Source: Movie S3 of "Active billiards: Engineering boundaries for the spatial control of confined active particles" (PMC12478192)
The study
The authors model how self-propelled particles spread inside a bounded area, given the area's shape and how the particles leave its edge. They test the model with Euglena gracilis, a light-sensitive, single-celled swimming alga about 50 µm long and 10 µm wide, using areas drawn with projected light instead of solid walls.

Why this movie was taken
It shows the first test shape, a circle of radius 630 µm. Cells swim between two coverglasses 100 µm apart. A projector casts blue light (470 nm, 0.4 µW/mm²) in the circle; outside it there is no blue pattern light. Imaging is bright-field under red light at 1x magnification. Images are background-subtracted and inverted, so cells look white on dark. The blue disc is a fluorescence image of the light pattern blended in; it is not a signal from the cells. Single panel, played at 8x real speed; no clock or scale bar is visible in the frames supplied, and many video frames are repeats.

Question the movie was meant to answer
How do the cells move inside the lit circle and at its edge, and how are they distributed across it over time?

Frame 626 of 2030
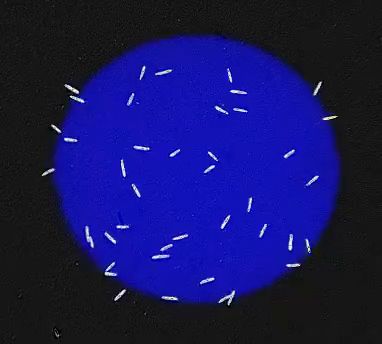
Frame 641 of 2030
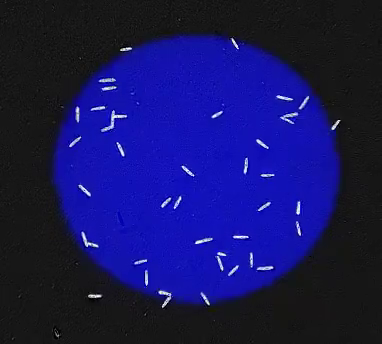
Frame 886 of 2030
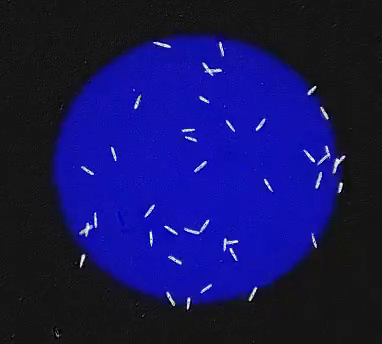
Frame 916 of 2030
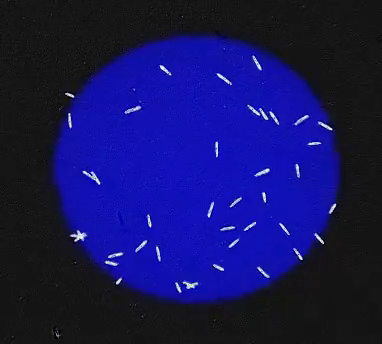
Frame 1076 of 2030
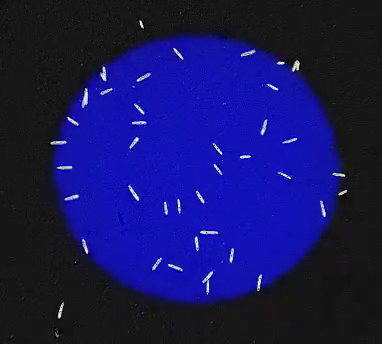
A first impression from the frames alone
Rim turns look three-dimensional, which could explain why cells forget their arrival direction. Seen: cells at or just outside the rim repeatedly appear strongly shortened, sometimes almost dot-like, while neighbours and free runners keep full length. In the close-up at 521 the shortened cell is not clearly wider. Notes 3, 10 and 12 follow cells that shorten, stall and re-lengthen at a new angle. Established: Euglena rolls while swimming, and its photophobic turn is tied to a change in flagellar beat. Inference: the turn carries the axis out of the image plane within the 100 µm gap. If the roll phase at the moment of the light drop is effectively random, this would scramble the in-plane heading and give the near-zero arrival-departure correlation (0.09) in the summary. A planar, reflection-like picture of the boundary would miss this step.

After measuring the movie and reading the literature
Algae tip on end when turning at light's edge
In about a quarter of their visits to a light-dark edge, swimming Euglena were caught looking shortened as if tipped on end, but visits with no shortening caught forgot the arrival direction almost as completely.

Euglena leaving a lit area stop, turn and swim back. The first reader noticed that turning cells look stubby, sometimes like dots, and proposed that they tip out of the image plane and so forget where they came from. The first half holds; the second is mostly unsupported, and its decisive tests (depth imaging, a thinner gap) cannot be run here.

The shortening is present at every place named. Strong shortening was caught in 1,008 of 3,511 edge visits across three movies. In S3, outlines below 50 µm make up at most 0.6% of any bin inside 500 µm, but 5% at 600-630 µm and 11% at 630-660 µm, around the nominal edge at 630 µm. It belongs to the turn: 20% of 582 stalled rim frames fall below two-thirds of the cell's own length, against none of 592 frames of cells moving at the same rim. S2 and S4 repeat it. Width stays the same (ratio 1.02), which argues against rounding up. That the body axis leaves the plane is inference, but expected: Euglena rolls about once a second and turns by switching its flagellar beat.

Does tipping erase direction? Overall arrival and departure angles are uncorrelated (r = -0.01). Visits with no shortening caught keep only a trace of mirror-like memory (r = -0.08, n=1,572); tipped ones do not (+0.06, n=1,008). The difference holds when tracks are resampled (0.058 to 0.215), and in S2 and S4 separately, but is absent in S3, and it concerns about 1% of the variance. Other results go against scrambling by tilt: depth of tilt does not predict departure spread, and in long visits tipped cells spread less than level ones. The simplest account is a turn of variable duration that ends when the light signal is good, with tilt as a by-product; this too is indirect. Sampling is the main limit: most tilts are caught in one frame, and halving the frame rate nearly halves the count, so many 'level' visits probably tilted unseen. A stronger role for tilt is unlikely, not excluded.

The source paper reports the weak memory and a 'stochastic rotation', and filters turning cells out (SI Fig. S1). I found no mention of tilt in its text, and no plot of body length in Figs 4-6 or S1-S2. The nearest opened study inferred more three-dimensional swimming in patterned light but saw nothing special at the boundary. What remains new is modest: how often and where the shortening happens, a new case of a known kind of turn.

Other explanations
1) Metaboly (rounding up): against, width unchanged (1.02) and area falls with length; after image blur a half-length cell of constant volume should look about 14% wider (my estimate), which is inside the upper tail of the spread, so single cases may be real (577-581 look slightly bent). About 5%.
2) Threshold, glare or overlay artefact: against, 0 of 592 moving rim frames below 0.67, most frequent in the dark beyond the border, and dots are obvious by eye. <2%.
3) Overlap splitting or merging: filtered by width and solidity; clear isolated examples. <2%.
4) Stall selection: an on-end cell cannot move in-plane, so 'stalled' favours it, and the comparison with random 3D axes is therefore weak. Interior stalls lack it (0 of 50 <0.5), but from only 20 tracks. The radial census needs no stalls.
5) Tilt is the main cause of memory loss: against, see above. Not excluded: sampling near 0.6 s misses perhaps half of the tilts; if half of 'level' visits were tilted, truly level ones would have r about -0.2 (my arithmetic), still weak. About 15%.
6) Nose against a coverglass: compatible with a dot held in place for 3 frames; not separable without depth.

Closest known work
Nearest: PMC9986316 (opened by passages): Euglena leave focus more often in heterogeneous light, read as more 3D motion, but nothing distinctive at the boundary.
PMC12478192 (source, opened): same cells and edges, near-memoryless scattering; no out-of-plane step.
PMC11588070 (opened by passages): two flagellar beats with rolling and sideways turning in darkness; makes such turns expected, but passages read do not measure projected length at a light edge. It cites Tsang 2018 (Nat Phys), not opened.
PMC5325543 (opened by passages): on-site rotation and tumbling in 140 µm chambers under strong blue light (step-up), scored from in-plane traces.
Left as new: the frequency and place of the shortening at step-down edges, and a weak, movie-dependent link to direction memory.

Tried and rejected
Tilt depth predicts departure spread: no (S3 rho 0.001, p=0.99; pooled Levene p=0.40; spreads 34.5-37.2 deg over tilt cuts 0.4-0.8). At dwell of 5 frames or more, tilted visits have LESS spread than level ones (35 vs 39, 38 vs 44 deg), opposite to scrambling. Tilted visits are not at exactly zero: r 0.06-0.12, slightly retro-reflecting. S3 short tilted r 0.35 (n=38) did not repeat in S2/S4. Grazing arrivals curve the S2 map the other way, so r is only a summary. Stratified p values ignored repeat visits; redone by track bootstrap. Positive control: interior cells crossing a virtual disc keep heading (73% within 30 deg, n=417) against 0% at the rim. First ellipse-fit geometry had a 6-7% pixel aspect error, corrected; a check lengths for S2/S4 remain uncorrected. Many subgroups were tried after the fact.

